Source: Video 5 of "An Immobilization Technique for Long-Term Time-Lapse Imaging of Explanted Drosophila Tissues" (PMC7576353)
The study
The authors hold dissected Drosophila tissues in low-gelling agarose under culture medium and film them for hours by 2-photon microscopy, from larval brains to adult testes.

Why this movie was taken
To follow individual cells in the developing lamina of the optic lobe, seen in cross-section in an explanted brain from the wandering third-instar stage. gcm-GAL4 drives nuclear GFP (title card: gcm>2xnls.GFP; shown in grey), marking nuclei of lamina precursor cells (LPCs) and lamina glia. LPCs arise at the lamina furrow and associate with photoreceptor axons to form columns; epithelial and marginal glia are classed by their position above or below photoreceptor growth cones. Labels mark the furrow, pre-assembly domain, axon entry point, columns and glia. Anterior is left, posterior right, lateral up. Coloured dots are manual tracks: LPCs in the first half, glia in the second; a dot stays at the last position if its cell leaves the plane. Clock hh:mm:ss; scale bar 20 µm; frame interval not stated.

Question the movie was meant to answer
How do LPC and glial nuclei move relative to the lamina columns over time?

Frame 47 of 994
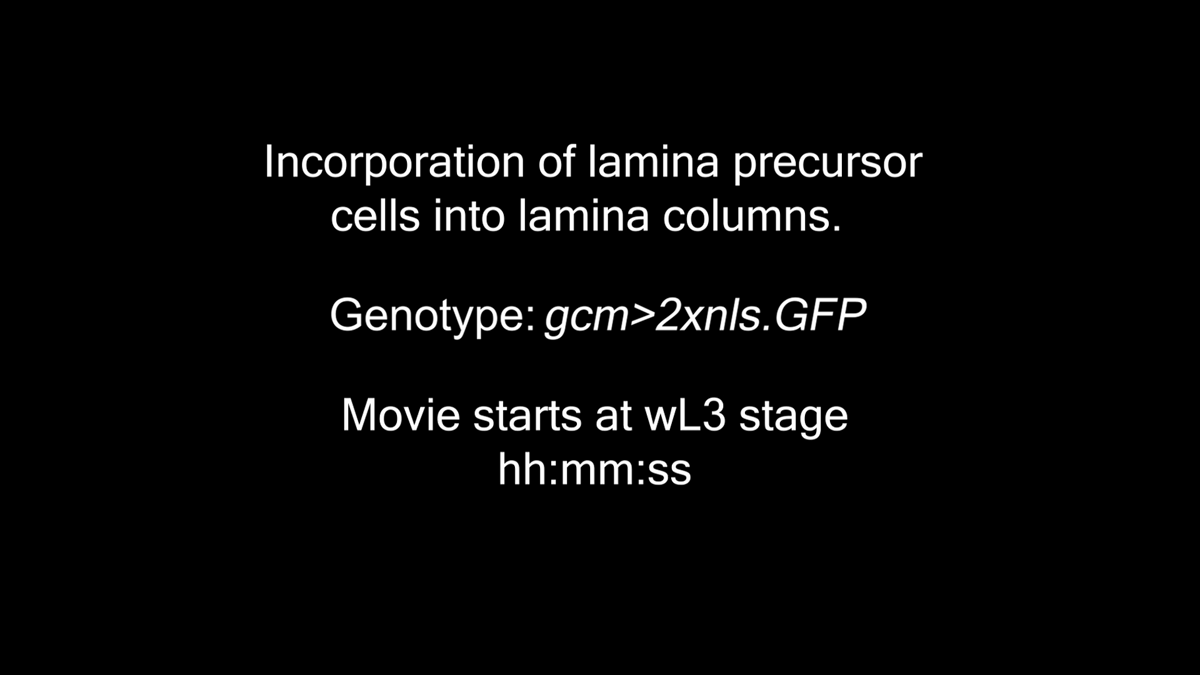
The lamina, the first optic ganglion of the fly visual system, is built in step with the eye that innervates it. From other work, neuroepithelial cells of the outer proliferation center become lamina precursor cells (LPCs) at the lamina furrow, and photoreceptor axons arriving from the eye disc deliver Hedgehog, which drives LPC terminal divisions and column assembly [PMC9507128], and then EGF, which triggers neuronal differentiation partly by way of glia [PMC9507125]. Because ommatidia mature row by row, new columns are added at the anterior edge, so anterior-to-posterior position reads as developmental age. Glia migrate in from separate progenitor zones; epithelial and marginal glia settle on either side of the R1–R6 growth cones and provide their stop signal.

Gcm is needed for both glial and lamina neuron development, so gcm-GAL4 driving nuclear GFP marks both populations, and in companion work also lamina wide-field neurons (Lawfs) lying beneath the lamina; position and behaviour must separate them. Axons are unlabelled, so contact with them can only be inferred. Tracking will test whether LPC nuclei join columns in order and whether glia keep their layers or move between them.

No tissue is visible yet: the title card only sets the start at wandering third instar, when, in the intact animal, column assembly is actively under way. Whether it continues in this explant remains to be seen.

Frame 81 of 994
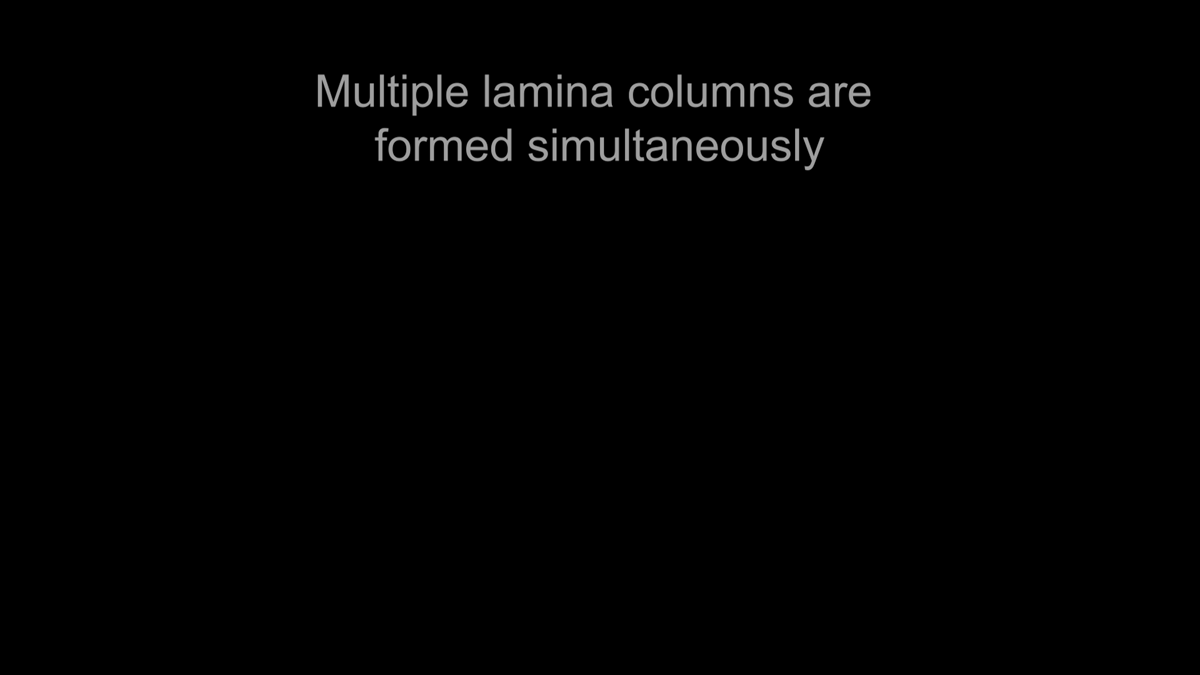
The lamina still has not come into view, but the authors now state their conclusion: several columns form simultaneously. This does not overturn row-by-row addition; it suggests that successive rows overlap, with LPCs still joining older columns while the next ones begin. In this cross-section, neighbouring columns along the anterior–posterior axis should be at successive stages of assembly.

Such overlap would make sense if each bundle of photoreceptor axons recruits LPCs locally. From other work, axon-derived Hedgehog induces the adhesion molecule Hibris in LPCs, which binds Roughest on photoreceptor axons. Assembly probably takes longer than the gap between arriving axon bundles, so several columns would be partly built at once.

The test is whether LPC nuclei tracked from the pre-assembly domain enter different columns during the same period. If instead one column fills before the next gains any nuclei, assembly is strictly sequential.

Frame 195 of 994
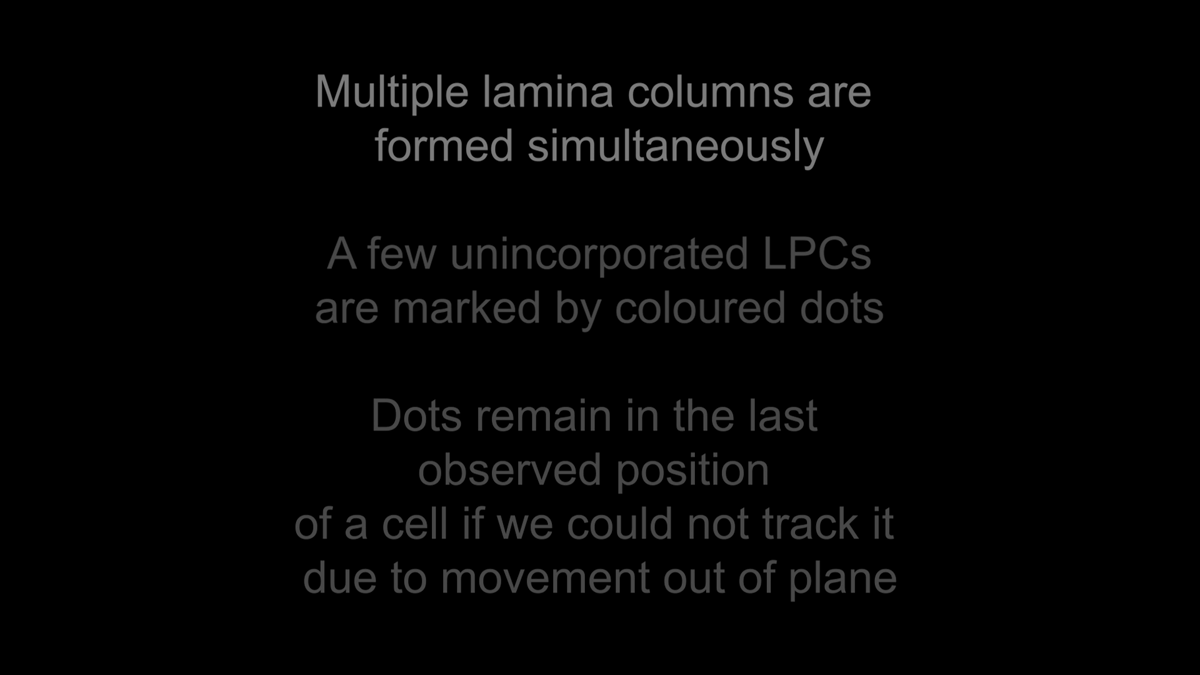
The lamina is still out of view, but the authors now define which cells they will follow: LPCs that are "unincorporated", meaning born and gcm-positive but not yet part of a column. That choice targets the step at which a precursor commits to one axon bundle, so each track should show when its nucleus joins a column and which one it joins.

The tracked cells are only a few, so they can show that columns recruit LPCs at the same time, but not how often each route is taken.

A stationary dot may mean a settled LPC or one lost from the plane, so arrest should be judged from the GFP nucleus beneath it. Loss from the plane is plausible biologically: the lamina is a curved, three-dimensional array, and LPCs probably shift dorsoventrally as well as posteriorly while packing around axons, although drift of the explant could also carry nuclei out of focus.

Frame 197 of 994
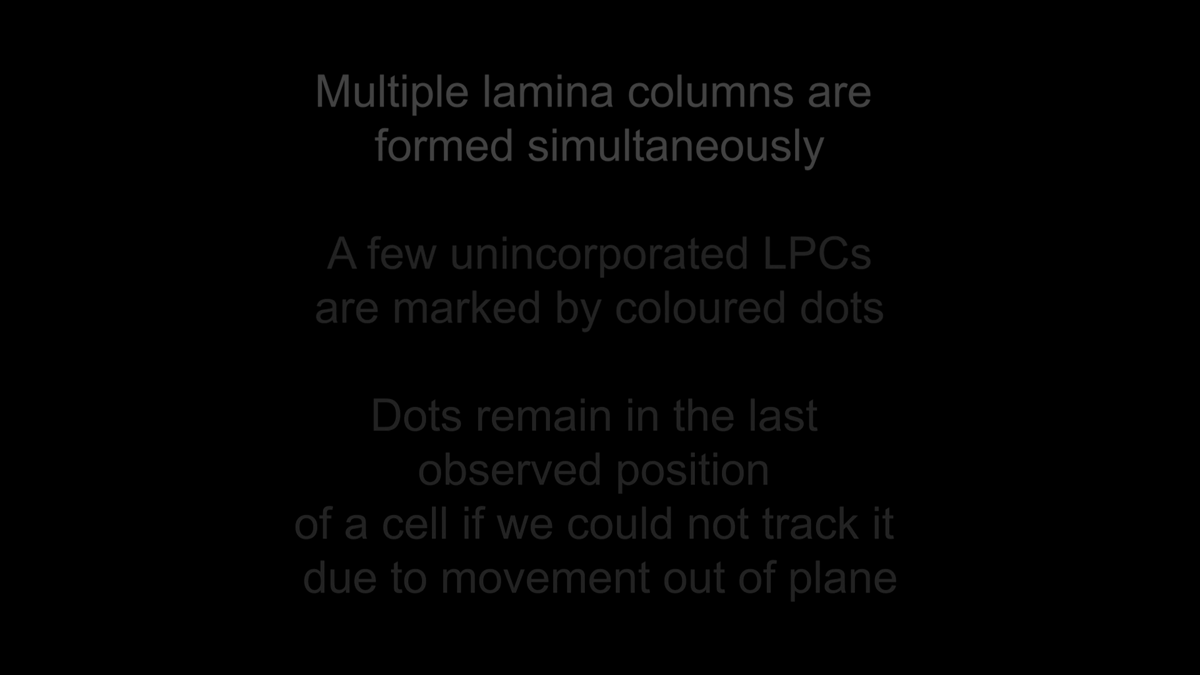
The lamina is still out of view. The same text card is only fading out, so this interval says nothing about LPC or glial behaviour, and simultaneous column formation remains the authors' claim, not something the movie has shown.

When the tissue appears, the first thing to establish is where each tracked LPC starts relative to the furrow, the pre-assembly domain and the youngest column, because that starting position is the reference for any later incorporation. Untracked nuclei in older columns will matter too: if they shift together with the tracked LPCs, growth or drift of the whole explant is the likelier cause. An LPC that changes its neighbours and lines up within a column would be better evidence of assembly.

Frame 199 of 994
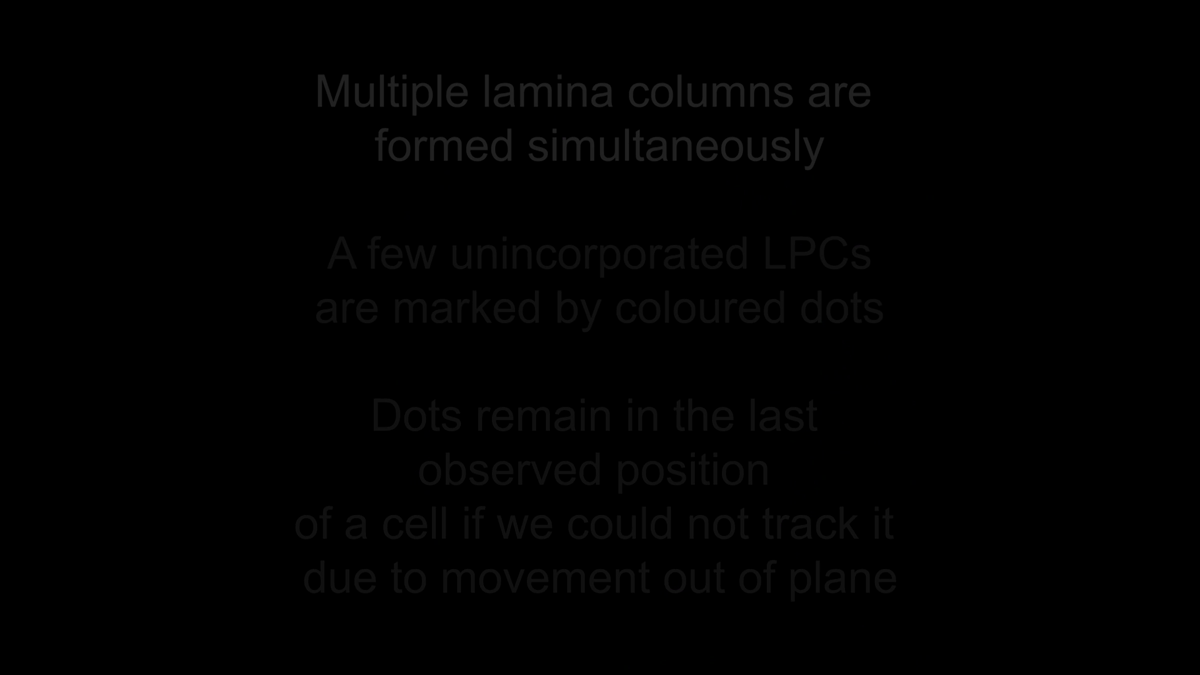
The lamina has still not appeared: the text card is only fading further, so no LPC or glial nucleus can yet be followed, and this interval neither supports nor weakens the claim that columns form simultaneously.

One limit of the reporter matters before tracking begins. The GFP is nuclear, so each track will follow a nucleus and not the whole cell. An LPC could already touch a photoreceptor axon through a thin process while its nucleus still lies outside the column, so nuclear alignment may lag behind the first adhesive contact. Conversely, a nucleus could shift inside a cell whose attachments stay put. Nuclear entry into a column is therefore best read as a visible, probably late, step of incorporation, and not as the moment the precursor chooses its axon bundle.

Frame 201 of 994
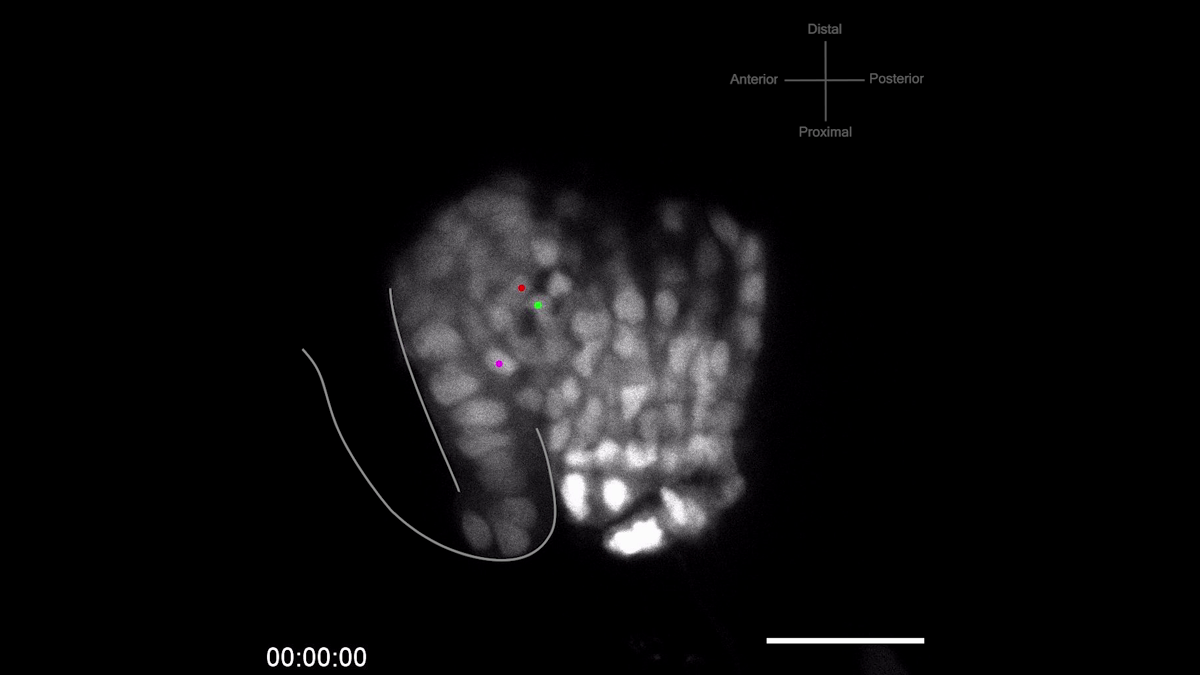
The lamina is now visible at time zero, and one section lays out its assembly sequence. If the outlines trace the furrow epithelium, its anterior limb is GFP-negative and dim nuclei first appear around the base, which fits gcm switching on as neuroepithelial cells turn through the fold and become LPCs. Above them, LPC nuclei crowd loosely in the pre-assembly domain. Further posterior they line up in distal–proximal stacks, several side by side, presumably each around an unlabelled axon bundle.

Beneath the columns lies a compact row of brighter nuclei, with the brightest just proximal to it. Their positions suit epithelial and marginal glia, with unlabelled R1–R6 growth cones probably between; their brightness probably reflects stronger or longer GAL4 activity.

All three tracked LPCs start outside the columns: one nearer the furrow, two more distal and closer to the youngest columns. Side-by-side stacks are compatible with simultaneous assembly, but only movement can show it.

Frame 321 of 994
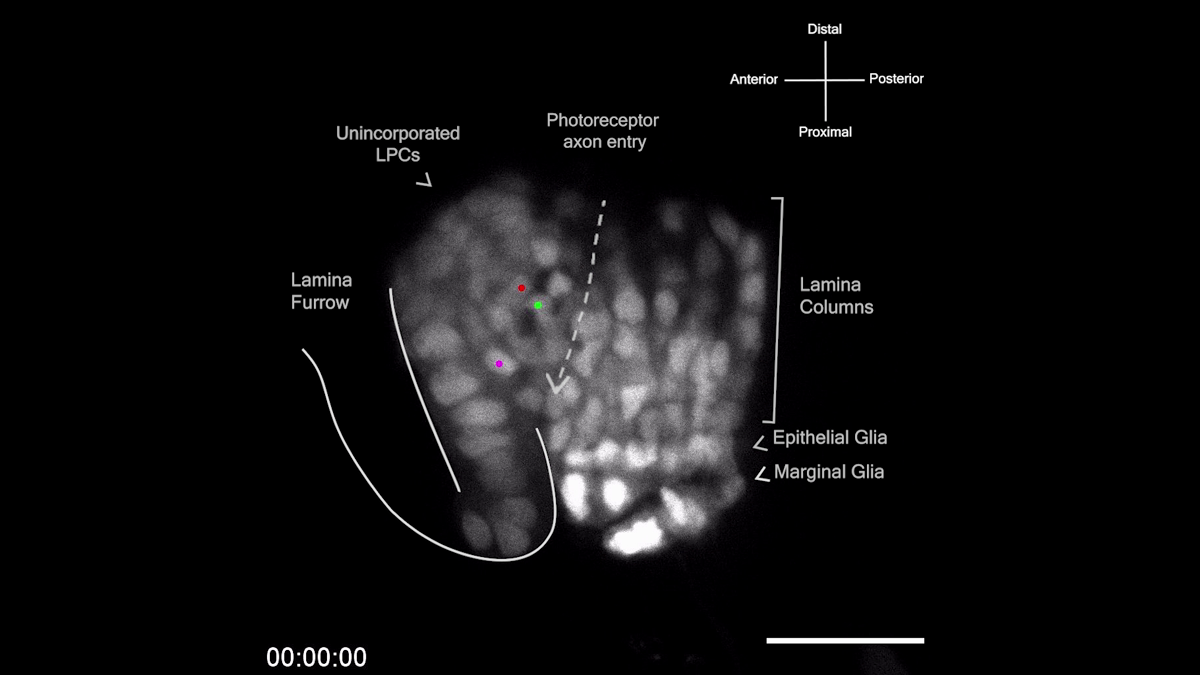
The lamina is held at time zero, so no LPC or glial nucleus moves in this interval, but the authors' labels now give its anatomy. They confirm the furrow and the two glial layers: epithelial glia in the compact row beneath the columns, and marginal glia proximal to it. The very brightest, deepest nuclei lie below the marginal glia label, so they could be marginal glia on a curved layer, medulla glia, or lamina wide-field neurons, which the same driver marks beneath the lamina in companion work.

The marked entry path puts the newest photoreceptor axons between the unincorporated LPCs and the columns, descending toward the furrow's posterior lip. That is where incoming axons could deliver Hedgehog to nearby LPCs and provide a surface for adhesion. All three tracked nuclei lie anterior to this path, so crossing it posteriorly and lining up in a stack would be the sign of incorporation. The axons remain unlabelled, so the path is the authors' annotation and cannot show individual contacts.

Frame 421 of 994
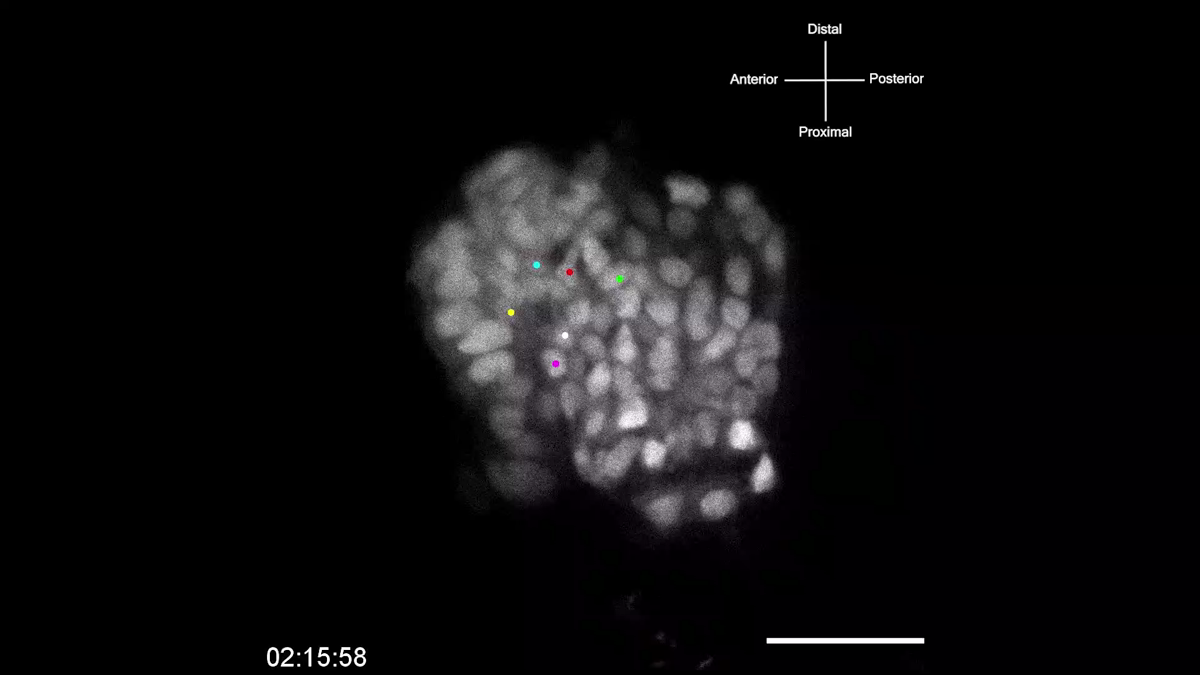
LPCs are now moving posteriorly out of the pre-assembly domain, the first direct evidence that assembly continues in the explant. Over 2 h 16 min the three original nuclei shift about 6–10 µm posteriorly, while the lamina's outer edges shift only 2–3 µm the same way, so most of this movement exceeds tissue drift. One of the two distal LPCs travels furthest and now sits among column nuclei, near the distal end of a stack. The other distal LPC and the one that began nearer the furrow have reached the border of the youngest columns, but incorporation is not yet clear. Newly tracked LPCs lie behind or beside them.

Entering at different distal–proximal levels fits several columns recruiting at once, though one apparent entry cannot prove it. Axon adhesion probably guides this movement, with crowding from newer LPCs possibly contributing.

The brightest deep glia have disappeared and the glial rows are less regular, most likely because the plane has shifted; this does not show glial migration or loss of gcm expression.

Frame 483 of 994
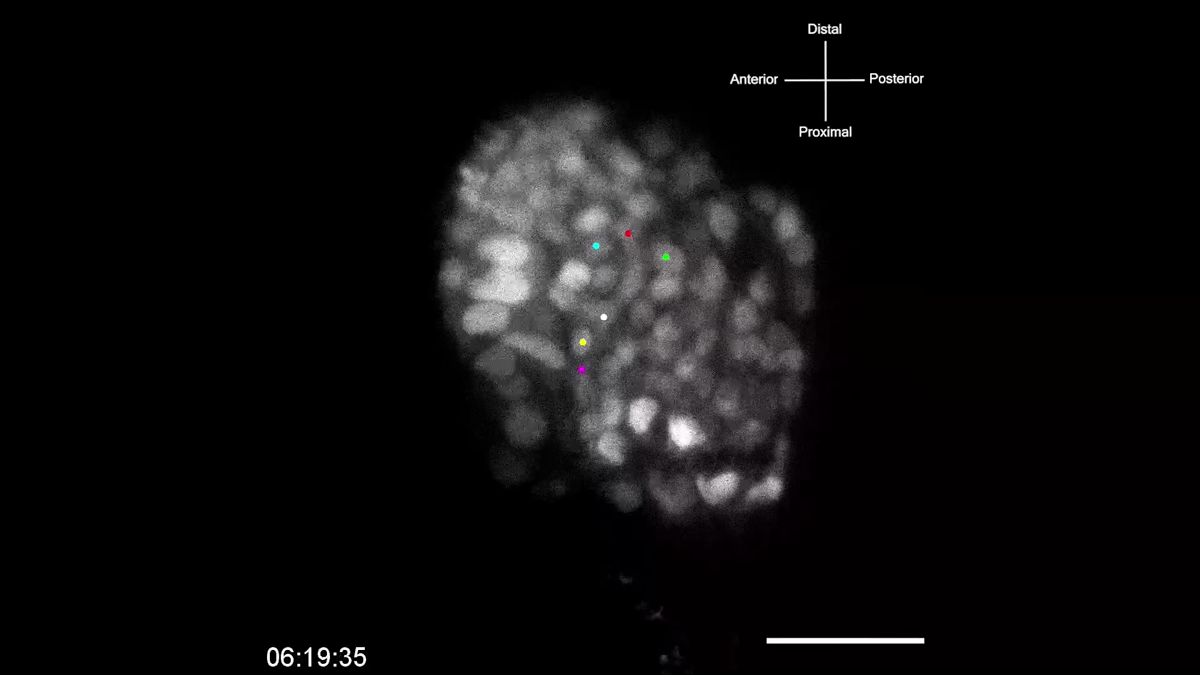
The youngest column is gaining a cell. A newly tracked LPC starts across the dark gap anterior to the columns, and its nucleus becomes elongated and oblique as it moves posteriorly and proximally. By about 4 h 15 min it is rounder and sits at a level between two earlier-tracked LPCs, though still about 2 µm anterior to both. It then moves no faster than the tissue, which drifts about 3.5 µm posteriorly over the interval, so it has probably incorporated. Squeezing between neighbours while adhering to an axon would explain the shape change. Another elongated nucleus now bridges the gap, perhaps on the same route.

The dot on the more proximal neighbour stops at about 4 h 10 min and does not follow the drifting tissue afterwards, so that cell was probably lost from the plane and the line of three is partly a stored position. The new LPC could therefore have slotted in between the two or simply settled against their anterior side; out-of-plane neighbours could mislead as well.

Meanwhile the leading distal LPC stays near the top of an older stack, and the two behind it advance about 7.5 µm, well beyond drift, without clearly aligning. Recruitment to the anterior line while distal LPCs still approach the columns fits overlapping assembly, without showing which column each will join.

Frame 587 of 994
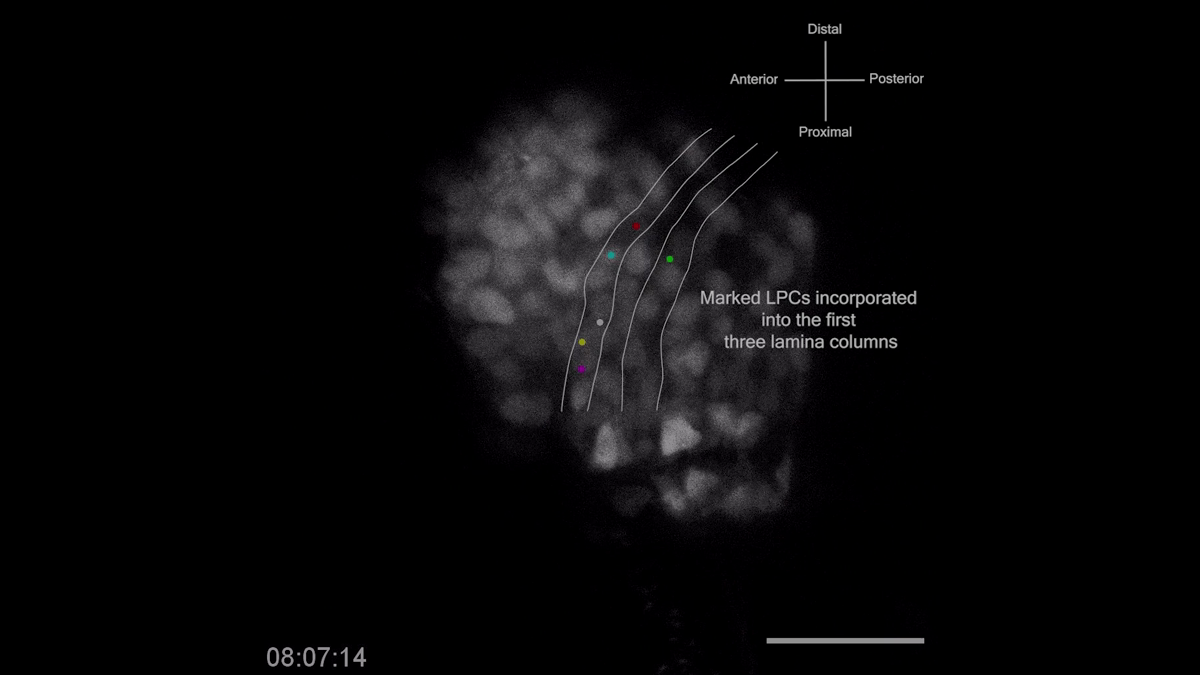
LPC movement has slowed, though less of the stillness is biological than it seems. The two trailing distal LPCs, which are still being followed, shift only 1–2 µm in about 1 h 50 min, roughly half their earlier pace or less, with the posterior border almost still. That fits cells slowing as they pack in and adhere to axons. The other four dots say nothing about arrest: one was already fixed before this interval, and the other three stop in turn between about 6 h 30 and 7 h 35 min, as expected if the cells left the plane. The elongated nucleus bridging the gap is no longer distinct, and its entry was not seen.

By 8 h the authors' outlines place the leading LPC in the third column and the other five in the youngest, with none clearly in the second. The trailing distal LPCs thus share the youngest column with the newcomer and do not by themselves show recruitment to neighbouring columns. The tally is also uncertain, because lost cells keep their last positions: around the dot lost longest, nuclei have since moved about 1.5 µm posteriorly, nearly half a column's width. Overlapping assembly remains plausible, but these tracks are weak support.

Below, a clearer dark band separates epithelial from marginal glia, probably the unlabelled R1–R6 growth-cone layer. The final dimming is a video fade.

